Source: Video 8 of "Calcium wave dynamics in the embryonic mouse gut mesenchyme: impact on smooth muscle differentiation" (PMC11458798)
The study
The authors image calcium signals in explanted embryonic mouse guts at several stages, and use drugs to test how these signals relate to the formation of the gut's smooth muscle layers.

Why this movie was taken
Crossing GCaMP6f reporter mice with Ht-PA::Cre mice gives embryos carrying the calcium sensor either in neural crest cells and their derivatives or, in about a quarter of embryos, in the mesenchyme instead. This is an example of the neural crest type, for comparison with the mesenchymal type used in the other calcium movies. It shows an E12.5 midgut; no drug is mentioned. Grey level is GCaMP6f fluorescence, brighter when calcium rises. Single panel, opening with a title card; the printed clock (min:sec) reaches 03:00. Scale bar 50 µm. Guts were held in agarose at about 36.5 °C and imaged by confocal microscopy, generally at 2 Hz; the exact microscope and frame interval for this movie are not stated.

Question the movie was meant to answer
Where is the calcium signal in a gut with the sensor in neural crest cells, and how does it change in space and time?

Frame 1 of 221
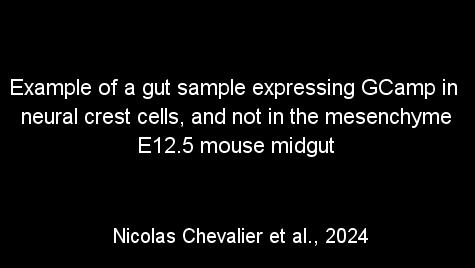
The gut wall at E12.5 is a simple tube, with an inner epithelium surrounded by mesenchyme in which the circular smooth muscle is only beginning to differentiate. Neural crest cells, mostly from the vagal level, migrate into this wall from the foregut end. Work in other mouse embryos shows that by this stage they have colonised the midgut and form an interconnected network in the outer mesenchyme, containing both dividing progenitors and the first neurons and glial precursors of the enteric nervous system.

In this embryo, Ht-PA::Cre recombination has put GCaMP6f in the crest lineage and, as the title card states, not in the mesenchyme. Calcium entering the cytosol through membrane channels or released from the endoplasmic reticulum should therefore brighten only crest-derived cells. Mesenchymal waves would go unseen directly, although they could still move the labelled cells if the tissue contracted. The comparison tests whether crest calcium activity has a different layout and rhythm from the mesenchymal waves: isolated flashes in single cells, coordinated firing across the network, or travelling waves. Spontaneous transients in embryonic enteric crest cells are known from other studies.

The card shows no tissue yet, so the network's resting calcium level and activity remain unknown.

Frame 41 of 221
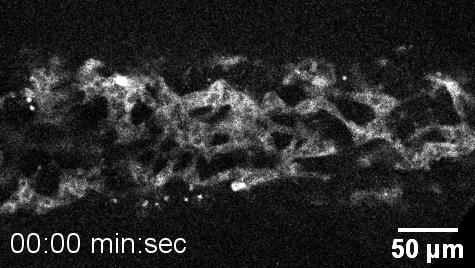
Crest-derived cells form a joined network along the midgut wall at the start of the recording (clock 00:00), fitting the colonised state expected at E12.5. Cells touch one another in strands and broader clusters, enclosing unlabelled gaps a few cells wide that probably hold the mesenchyme these cells migrated through. Such contacts, which in other studies depend partly on cell adhesion molecules, support chain-like migration and could later carry signals between cells.

Most of the network has a similar, moderate GCaMP6f signal, with many cells showing a darker centre, as expected from a sensor largely kept out of the nucleus. A compact cell or cell fragment beside a lower strand and a patch in an upper cluster are much brighter. They may be in a calcium transient, but high sensor expression or a damaged, calcium-loaded cell would look the same; only a later fall in signal could tell. No network-wide activation is evident at this instant.

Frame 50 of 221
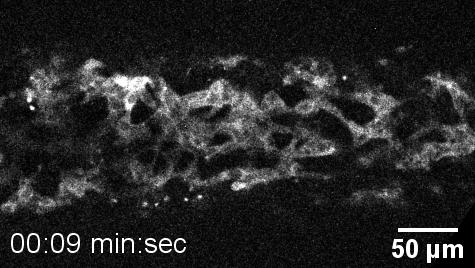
A small group of crest-derived cells in the upper cluster, next to the patch that was already bright, raises its cytosolic calcium while most of the network stays near baseline. GCaMP6f changes little along the cluster's outer margin for about the first 4 s, then nearly doubles there by 00:08–00:09. The stalk beside the neighbouring unlabelled gap, raised from the start, climbs more slowly, some 35 µm in all. The bright patch itself does not change. From 00:04 to 00:07 a cell across a narrow gap, on the flank facing the main network, also rises modestly. This probably involves a few touching cells, though one branched cell could contribute. A rise over several seconds is slower than a single action potential would usually give. Release from the endoplasmic reticulum, perhaps triggered by ATP or another local signal, is plausible, but repeated firing could also sum to this.

The compact bright body beside the lower strand dims over the same interval, and cells in the strand farthest away settle from a slightly raised level. The tissue shifts by less than half a micrometre, so decaying transients are likelier than a change of position. No wave crosses the network.

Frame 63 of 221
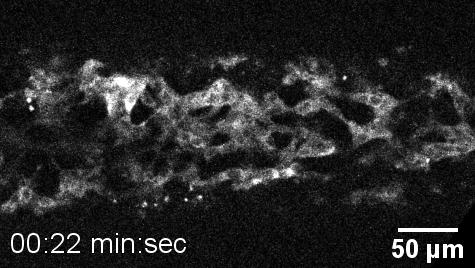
Calcium activity in the crest network stays local, but a second crest-derived cell or process now joins the active group in the upper cluster. The group does not act as one: cytoplasm along the outer margin peaks at about 00:10 and sinks back close to its starting level by 00:20, while the stalk beside the gap keeps climbing throughout. So neighbouring cells, or parts of one cell, handle calcium separately. A rise held for this long favours sustained store release or entry, or repeated transients, over one brief discharge. The cytoplasm on the other flank stays near baseline until about 00:18, brightens at 00:19–00:20 and is clearly raised by 00:22, as a strip about 20 µm long. This delayed, neighbour-sized step could be cell-to-cell signalling through gap junctions or released ATP, but independent activity of adjacent cells is equally possible.

In the lower strand, the compact bright body fades by about 00:16, while cytoplasm some 45 µm along the strand brightens from about 00:16 to 00:22. No advancing front links the two. The strand stays in place to within half a micrometre, so this is probably real calcium change. Most of the network stays near baseline.

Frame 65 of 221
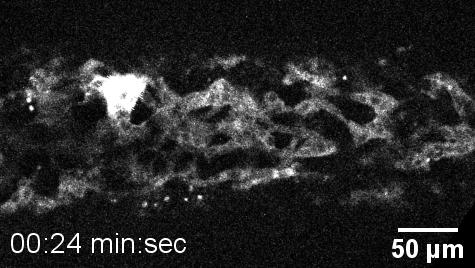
The active group in the upper cluster shifts from a slow calcium climb to a steep surge with a direction. The flank that had just risen leads; the centre passes its half-rise at about 00:22–00:23, and the outer margin and narrow lower end, some 20 µm farther, follow 1–2 s later. By 00:24 GCaMP6f is raised across nearly the whole area, about 40 µm across, including the margin that had returned to baseline. This looks like a small local wave of roughly 10–20 µm per second, within one cell or between packed cells. The acceleration suggests a threshold was crossed. Calcium-dependent release through IP3 receptors, with entry through T-type channels, is plausible: in E11.5 crest cells, blocking either route cuts activity, while ryanodine and tetrodotoxin do not (PMC12876838). The signal saturates, so the true peak and the borders between cells are hidden.

The flanks now merge, so the earlier "second cell" may have been part of the same cell or group. The surge stops sharply at the unlabelled gap, and the strands beyond stay near baseline. Physical continuity of the network is therefore not enough to spread the signal at this moment. The lower strand eases slightly, with no sign of a linked response.

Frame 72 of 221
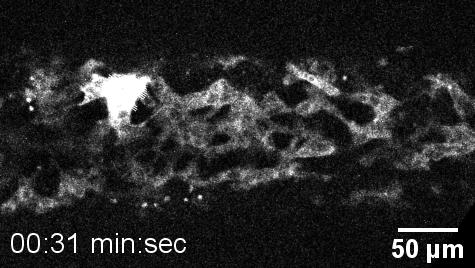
Calcium in the active upper cluster stays high rather than decaying, and the response creeps into adjoining crest-derived cytoplasm. GCaMP6f remains saturated for the whole 7 s, so continued store release with calcium entry, or repeated firing, fits better than one brief discharge. The narrow lower end fills in, and the branched cytoplasm on the flank away from the main network brightens, most clearly from 00:29 to 00:31. That is only about 20 µm in several seconds, much slower than the surge that preceded it. It could be cell-to-cell spread or a late rise within the same branched cell. The comb-like fringe around the saturated area is an image artefact, not filopodia.

About 150 µm away, an elongated crest-derived cell or strand, some 45 µm long, begins to brighten at 00:24–00:25, within a second or two of the surge, first in its middle and a few seconds later toward its ends. The cells between remain near baseline, and a diffusing signal could hardly cross that distance so fast. Coincidence is therefore likeliest, though a link outside this optical plane cannot be excluded. The lower strand keeps dimming.

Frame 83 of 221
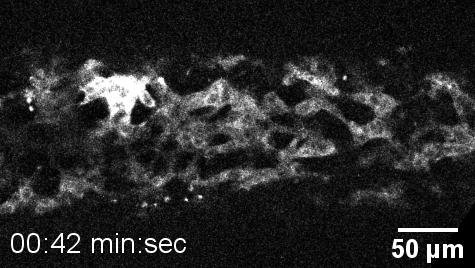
Calcium in the active upper cluster starts to fall while neighbouring crest-derived cells are recruited at its edge. The core stays saturated until about 00:40, some 16 s after the surge. By 00:42 darker spots reappear in it, which supports several packed cells, and the tip of the narrow lower end has already lost most of its signal. Pumping by SERCA and plasma-membrane calcium ATPases is probably now outpacing release and entry. The recovery also argues against simple overloading of a dying cell.

On the flank facing the main network, a small cell or process about 15 µm long, dim before, brightens from about 00:38 and is strongly raised at its rim by 00:42. A spot just across a narrow gap rises almost together with it. So the surge's sharp edge was a delay, not a fixed barrier. Slow transfer through gap junctions or released ATP is plausible, though independent firing is possible. Beyond this most of the network stays near baseline, apart from a modest rise along the thin rim of a cell at the far edge of the main network from about 00:36.

The distant elongated cell begins to dim at 00:41–00:42 but is still raised, some 18 s after it started.

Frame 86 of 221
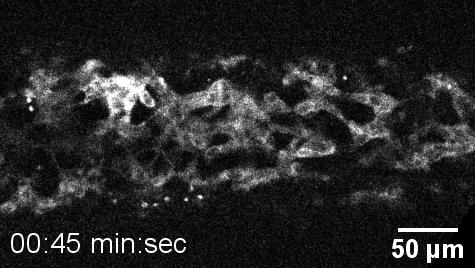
Crest-derived cells in the active upper cluster are now clearing calcium together, but not evenly. The tip of the narrow lower end was already nearly clear; within about 3 s GCaMP6f falls below saturation across the flank away from the main network and then much of the core, exposing more dark, nucleus-sized spots. The stalk beside the unlabelled gap and the junction with the recruited neighbour stay very bright. GCaMP6f itself usually unbinds calcium in under a second, so this slower fall probably tracks extrusion and store refilling outpacing residual release or entry.

The lower end filled in late yet recovers first, while the stalk, which was raised before anything else, is still held high, so recovery does not simply retrace the order of activation. The late parts may have taken on less calcium, or the stalk may keep a source of release or entry; saturation hides the peaks. The outer flank leads the core by only about a second.

The small neighbour facing the main network stays raised around its dark centre, as expected from its later start. Beyond it, calcium does not visibly advance, so recruitment appears to have stalled at the cluster's edge.

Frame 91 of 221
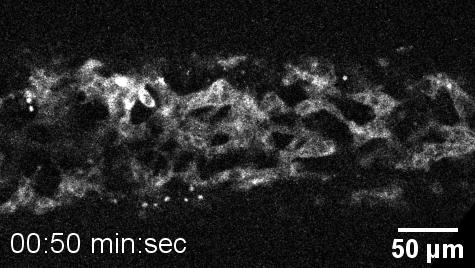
Crest-derived cells in the upper cluster clear calcium until their responses separate, showing that the cells, or regions of cells, recover at different rates. Most of the former core is no longer saturated by 00:50. The spot about 10 µm across that remains very bright is the patch that was already saturated when recording began, so it is not a remnant of the surge; dense sensor or a chronically calcium-loaded cell is likelier. The stalk beside the unlabelled gap, raised from the start and still bright, is the slowest part to recover; sustained local release or entry, or slower extrusion, could hold it there. The small neighbour facing the main network stays strongly raised around its dark, probably nuclear, centre, more than 10 s after it began to rise, so it does not follow the core's decline.

Just beyond that neighbour, at the near edge of the main network, a patch about 10 µm wide brightens at 00:49–00:50. If it persists, recruitment had not fully stalled, as I suggested earlier. Delayed cell-to-cell signalling is plausible, but independent activity remains possible. The wider network stays near baseline, with no travelling wave.

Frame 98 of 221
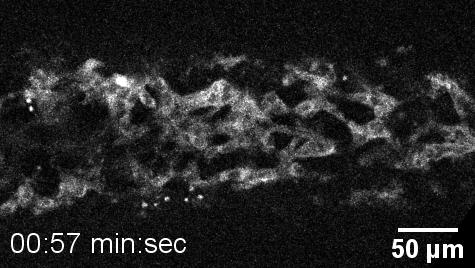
The cluster's calcium episode is ending, and its last active members shut off at different times. The patch at the near edge of the main network strengthens at 00:51–00:52, then returns to baseline by 00:54. This brief local rise and fall makes a focus shift less likely and supports one further step of recruitment, although independent firing remains possible. It lasts only about 4 s, short enough for a single release event or a short burst of firing.

The stalk beside the gap falls steeply at 00:53–00:55, ending a rise of more than 50 s that began before the recording, the longest in the cluster. The small neighbour holds its calcium until about 00:55, then drops to near the surrounding level by 00:57, ending a plateau of almost 20 s. The spot across the narrow gap, which rose almost together with it, fades earlier, by 00:54, so a shared onset did not enforce a shared recovery. Each cell's own pumps, stores and entry channels probably set its duration.

The spot in the former core is as bright as at the start of the recording, before the surge, which points to dense sensor or chronic calcium loading. No wave enters the wider network.

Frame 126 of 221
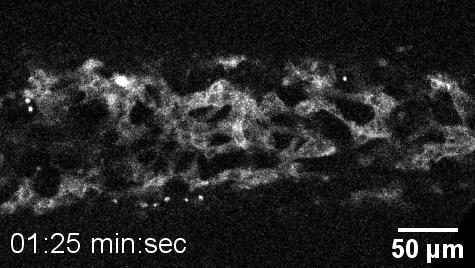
Crest-derived cells now fire one after another at scattered sites, each in a brief, confined calcium rise, with no repeat of the upper cluster's long surge. In the lower strand, a narrow process or cell edge about 20 µm long, already slightly raised at 00:57, is bright at 01:02–01:06 and back near baseline by 01:11. A second segment, some 50 µm along, is bright at 01:16–01:20 and mostly recovered by 01:25. The stretch between shows no advancing front, so independent firing is likelier than a wave. An isolated outer cell or small group peaks around 01:20, and a strip about 25 µm long in the main network is raised only at 01:25.

These rises of several seconds probably reflect short bursts of firing or limited store release. Their separate timing suggests no shared pacemaker, and the surrounding tissue moves little, making a focus shift unlikely.

The former core's saturated spot persists unchanged, favouring dense sensor or a chronically calcium-loaded cell over a continuing transient.

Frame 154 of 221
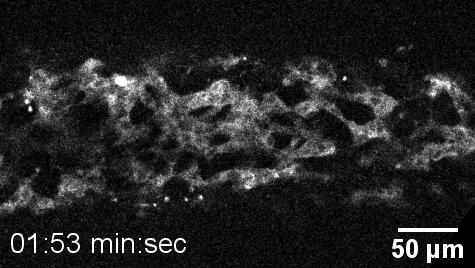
One elongated crest-derived cell, or a short chain of cells, in the main network goes through a full calcium episode while the cells it touches stay near baseline. The strip raised at 01:25 was its onset. By 01:30 GCaMP6f is saturated along a body about 25 µm long and bright through a thin extension, some 50 µm in all. It holds to 01:34, is falling by 01:39 and reaches baseline by about 01:48, so this rise is longer than the brief ones I described last time.

The body brightens first and dims last, while the extension clears earlier. If this is one cell, a soma with a process would fit: thin processes, with more membrane per volume, usually extrude calcium faster. Repeated firing or sustained store release could maintain the plateau.

At 01:53 a rounded cell-sized patch in the lower strand brightens, too late and too far away to suggest a continuous wave. Activity remains sequential and local.

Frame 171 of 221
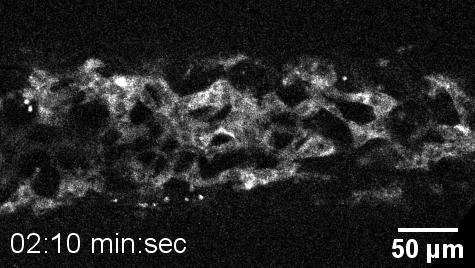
Crest-derived cells keep taking short, separate turns at raising calcium, though in the lower strand touching cells now respond nearly together. The rounded cell that had started by 01:53 is very bright by 01:56, as is cytoplasm farther along the strand. By 01:59 the stretch between them is also bright around a dark, probably nuclear, centre, making a group about 45 µm long that fades through 02:10. Both ends rise before the middle, so no single front runs along the strand; gap-junction coupling, released ATP or shared excitation could link the cells.

Three more sites rise within a few seconds of this group: a spot on the upper cluster's flank facing the main network, peaking at 01:56–01:59, and two places in the strands farthest from that cluster, one lasting about 10 s from 01:51 and one rising from about 01:55 and still raised at 02:10. Quiet cells lie between all of them, so the overlap is probably chance among many independent sites, though a shared drive, such as a factor from the mesenchyme, cannot be excluded.

In the main network, a thin process along an unlabelled gap and the rounded cytoplasm joining it brighten sharply by 02:04 and stay raised at 02:10. One cell body with its process is plausible. Its immediate neighbours stay near baseline.

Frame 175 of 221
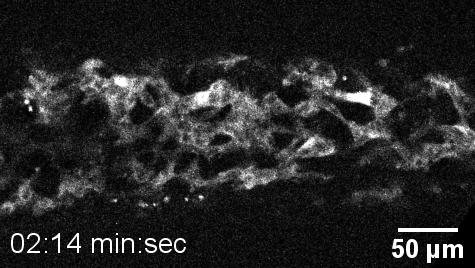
A wedge-shaped crest-derived cell, or tight pair, in a strand beside an unlabelled gap goes through a fast, strong calcium surge. Its wide part, about 25 µm long, is modestly raised at 02:10, brighter at 02:11 and saturated from 02:12 to 02:14. The narrow tapering end brightens about a second after the wide part, as expected if the rise starts in a soma and enters its process. A climb over 2–3 s suits regenerative store release or entry through voltage-gated channels; in E11.5 crest cells the T-type kind matters, while sodium-channel firing is not needed (PMC12876838). The surge ends abruptly at the adjoining cytoplasm, which stays near baseline.

Two other sites rise over the same seconds, beginning at 02:10–02:11 and reaching their height slightly later: a patch about 15 µm wide in the main network, over 100 µm away, and one edge of a cell with a darker centre. Three starts within about 2 s are striking, but quiet cells separate all three and nothing travels between them, so coincidence is likelier than a spreading signal. Meanwhile the thin process along the main-network gap, probably the one raised since 02:04, recovers by 02:14.

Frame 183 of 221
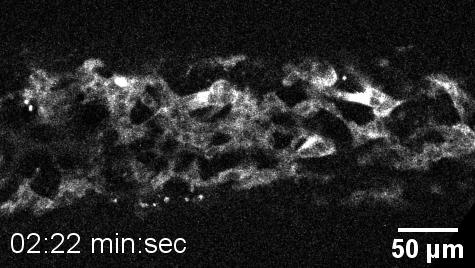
Calcium activity now reaches two cells near the wedge-shaped cell. The wedge's wide part stays saturated throughout, a plateau of about 10 s since 02:12, so sustained entry, store release or repeated transients are likelier than one discharge. From 02:14–02:15 a crescent of crest-derived cytoplasm some 20 µm from the wedge's tapering end brightens and stays raised. The cell touching the wide end stays near baseline until about 02:19, brightens at 02:21 and is strongly raised by 02:22 around a dark, probably nuclear, centre, over some 20 µm. So the abrupt border I described last time was not a lasting block. Within this neighbour, however, the rim away from the wedge rises before the cytoplasm at the shared border, which does not fit simple inflow of calcium from the wedge. Released ATP or slow transfer that triggers the neighbour's own release would fit better; independent activity remains possible.

The cell with one raised edge holds that rise for the full 8 s without filling evenly, suggesting local calcium handling or an overlapping process from another cell. The patch in the main network remains raised, and a strand across the gap creeps upward from about 02:18. The lower strand fades. Cells between these sites stay quiet, so there is no network wave.

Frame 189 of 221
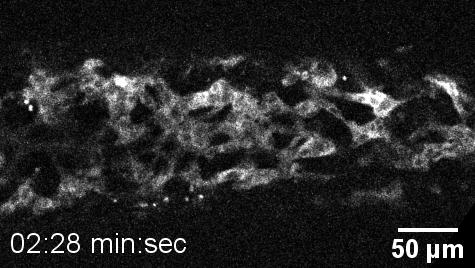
The wedge-shaped crest-derived cell and its recruited neighbour peak together, then begin clearing calcium almost in step. The neighbour saturates around its dark, probably nuclear, centre at 02:23–02:25, and a thin process along the gap becomes bright for roughly 20 µm. As it does so, the wedge's tapering end, which had been easing, brightens a second time. By 02:28 both cells have dimmed, with the tapering end and the process among the clearest losses. The wedge's plateau lasted about 15 s, but the neighbour's much less. The second rise and the nearly shared recovery, unlike the separate shut-offs in the upper cluster, could reflect coupling that drove both. Coincidence remains possible.

Across the gap, about 50 µm away, a crest-derived cell or strand reaches its height at about 02:28. The thin process faintly points toward it, but this strand was already climbing slowly before the neighbour fired, so the neighbour did not start its rise. A steeper climb from 02:23 leaves room for reinforcement by contact or released ATP; independent activity would fit as well.

The crescent near the tapering end, the one-edged cell and the main-network patch all fade, and most of the network stays near baseline.

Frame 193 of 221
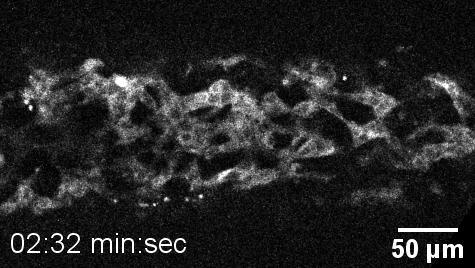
The wedge-shaped crest-derived cell and its recruited neighbour finish clearing calcium together. Between 02:28 and 02:32 GCaMP6f falls smoothly in both to near the level of the surrounding network, and dark, probably nuclear, centres reappear. The tapering end and the thin process along the gap fade early, while the cytoplasm around the centres holds on slightly longer, as expected if thin processes extrude calcium faster than somata. A fall over several seconds again suggests gradual pumping into stores and out of the cell. The matched recovery supports coupling between the pair but does not prove it.

The cell across the gap starts to dim at about 02:30, a second or two after the pair, and its brightest part has lost more than half its rise by 02:32, while the end nearer the outer margin stays raised. It therefore recovers close to the pair but not in step with it. The strand just below the pair, although physically continuous with it, shows only a modest rise at one spot, now easing, so most of it was not recruited.

In the lower strand, a narrow streak about 15 µm long, creeping up since about 02:27, is clearly bright from about 02:30, probably another independent event.

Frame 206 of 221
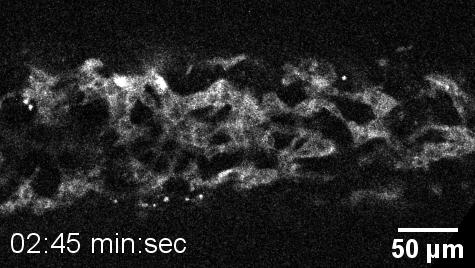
Most of the crest network spends this interval at rest, until one cell or tight pair on the upper cluster's flank facing the main network surges. GCaMP6f stays near baseline there through 02:38. By 02:41 a small tip at the outer margin brightens, and by 02:43 the adjoining cytoplasm along the unlabelled gap is saturated for about 15 µm, remaining so at 02:45. The rise may begin in an outer process and enter the cell body, the reverse of the order in the wedge-shaped cell, but two touching cells firing in turn would look similar. A burst of firing or regenerative store release fits this speed. The same flank was active earlier, so these may be cells firing again, though I cannot confirm their identity.

The lower-strand streak stays raised until about 02:41, then weakens, a rise of over 10 s that does not engage the whole strand. The cell across the gap from the wedge has recovered. Activity still shows no shared rhythm or travelling wave.

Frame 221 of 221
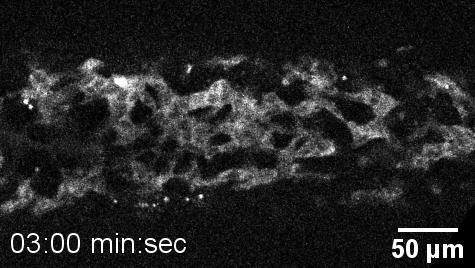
A long crest-derived cell, or two touching cells, in the strand farthest from the upper cluster fires along an arch of at least 55 µm around an unlabelled gap. The end attached to the strand and the thin bridge climb first, from about 02:46 to 02:49; the far end then surges within a second at 02:50, peaks by 02:52 and recovers first, near baseline by 02:56, with the attached end following at about 02:58. This order suggests excitation or calcium-triggered release passing over the bridge, tens of micrometres in 1–3 s, and igniting the far end. That end may be a second cell, since its rise is so much steeper. The parallel strand beneath stays near baseline.

A small isolated fragment or process just outside the network brightens from about 02:46 and is still raised at the end. The upper-cluster flank cell has largely cleared its calcium by about 02:56, ending a rise of roughly 14 s. The former core's saturated spot lasts to the end, so dense sensor or chronic calcium loading remains likelier than a transient.

Across three minutes, crest cells show scattered transients of seconds to tens of seconds, sometimes recruiting a neighbour, without a visible network-wide wave. Slower or deeper coordination could still have been missed in this short recording of one optical plane.

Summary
At E12.5, neural crest cells form a joined network in the midgut wall. GCaMP6f reports calcium rising in their cytosol, and its decline reflects pumping into stores and out of the cell. The network kept its layout for three minutes, moving less than half a micrometre, and most cells stayed near baseline while a few took turns.

The largest episode was in the upper cluster: a slow, uneven climb from about 00:04, a surge spreading over about 40 µm at 00:22–00:24, saturation to about 00:40, then uneven recovery to 00:57 as edge neighbours joined late. Scattered, mostly single-cell rises followed from 01:02 to 01:48, then a lower-strand group with several distant sites from 01:51. A wedge-shaped cell surged at 02:12, its contacting neighbour joined at about 02:21, and both recovered by 02:32. A flank cell fired at 02:41–02:56, and an arch at least 55 µm long at 02:46–02:58. One spot in the upper cluster was saturated throughout and is not a transient. In E11.5 crest cells such activity needs T-type calcium channels and 2-APB-sensitive (probably IP3-gated) stores, driven by endothelin-3, and persists in tetrodotoxin (PMC12876838); without drugs, this movie cannot test that.

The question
Largely answered for this gut. The signal lies in the crest network, outlining strands and clusters around unlabelled gaps (frame 41 onward). In time, it consists of local transients lasting about 4 s to over 50 s, at different sites, with no shared rhythm and no network-wide rise detectable in the quiet cells. Frames 63–98 show the cluster's surge and recovery, 126–154 scattered activity, 175–193 the wedge and its neighbour, and 206–221 the last events. Suggested spread stayed within one group or its contacting neighbours. By contrast, the study's E12.5 mesenchyme movie shows waves every 15–22 s that light nearly the whole field within a second or two. Mostly asynchronous single-cell events with rare spread also match other work on crest cells (PMC12876838). The movie cannot establish cell identity or mechanism: it shows one gut, one optical plane and three minutes, with saturated peaks.

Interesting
1. Contacting cells joined several seconds late (about 00:38 and 02:21). The second began at the rim away from its active neighbour, which argues against simple calcium inflow and fits released ATP or a triggered response. I am sure of the timing and unsure of coupling, since independent activity could coincide. Test: gap-junction blockers, P2 receptor antagonists, and photo-uncaging calcium in one cell.

2. Transients differed widely in duration, from about 4 s beside the upper cluster (00:49–00:53) to over 50 s in the stalk beside its gap. Progenitors, early neurons and glial precursors might handle calcium differently. The variation is clear; the link to cell type is a guess. Test: image, then stain the same cells for Sox10, HuC/D and Phox2b, and compare responses to endothelin-receptor and T-type channel blockers and store depletion.

3. Thin processes often cleared calcium before cell bodies (01:30–01:48, 02:25–02:32), possibly through their higher surface-to-volume ratio. I am moderately sure of the order, less sure that each pair is one cell. Test: sparse labelling with a ratiometric sensor, in volumes, with pump inhibitors.

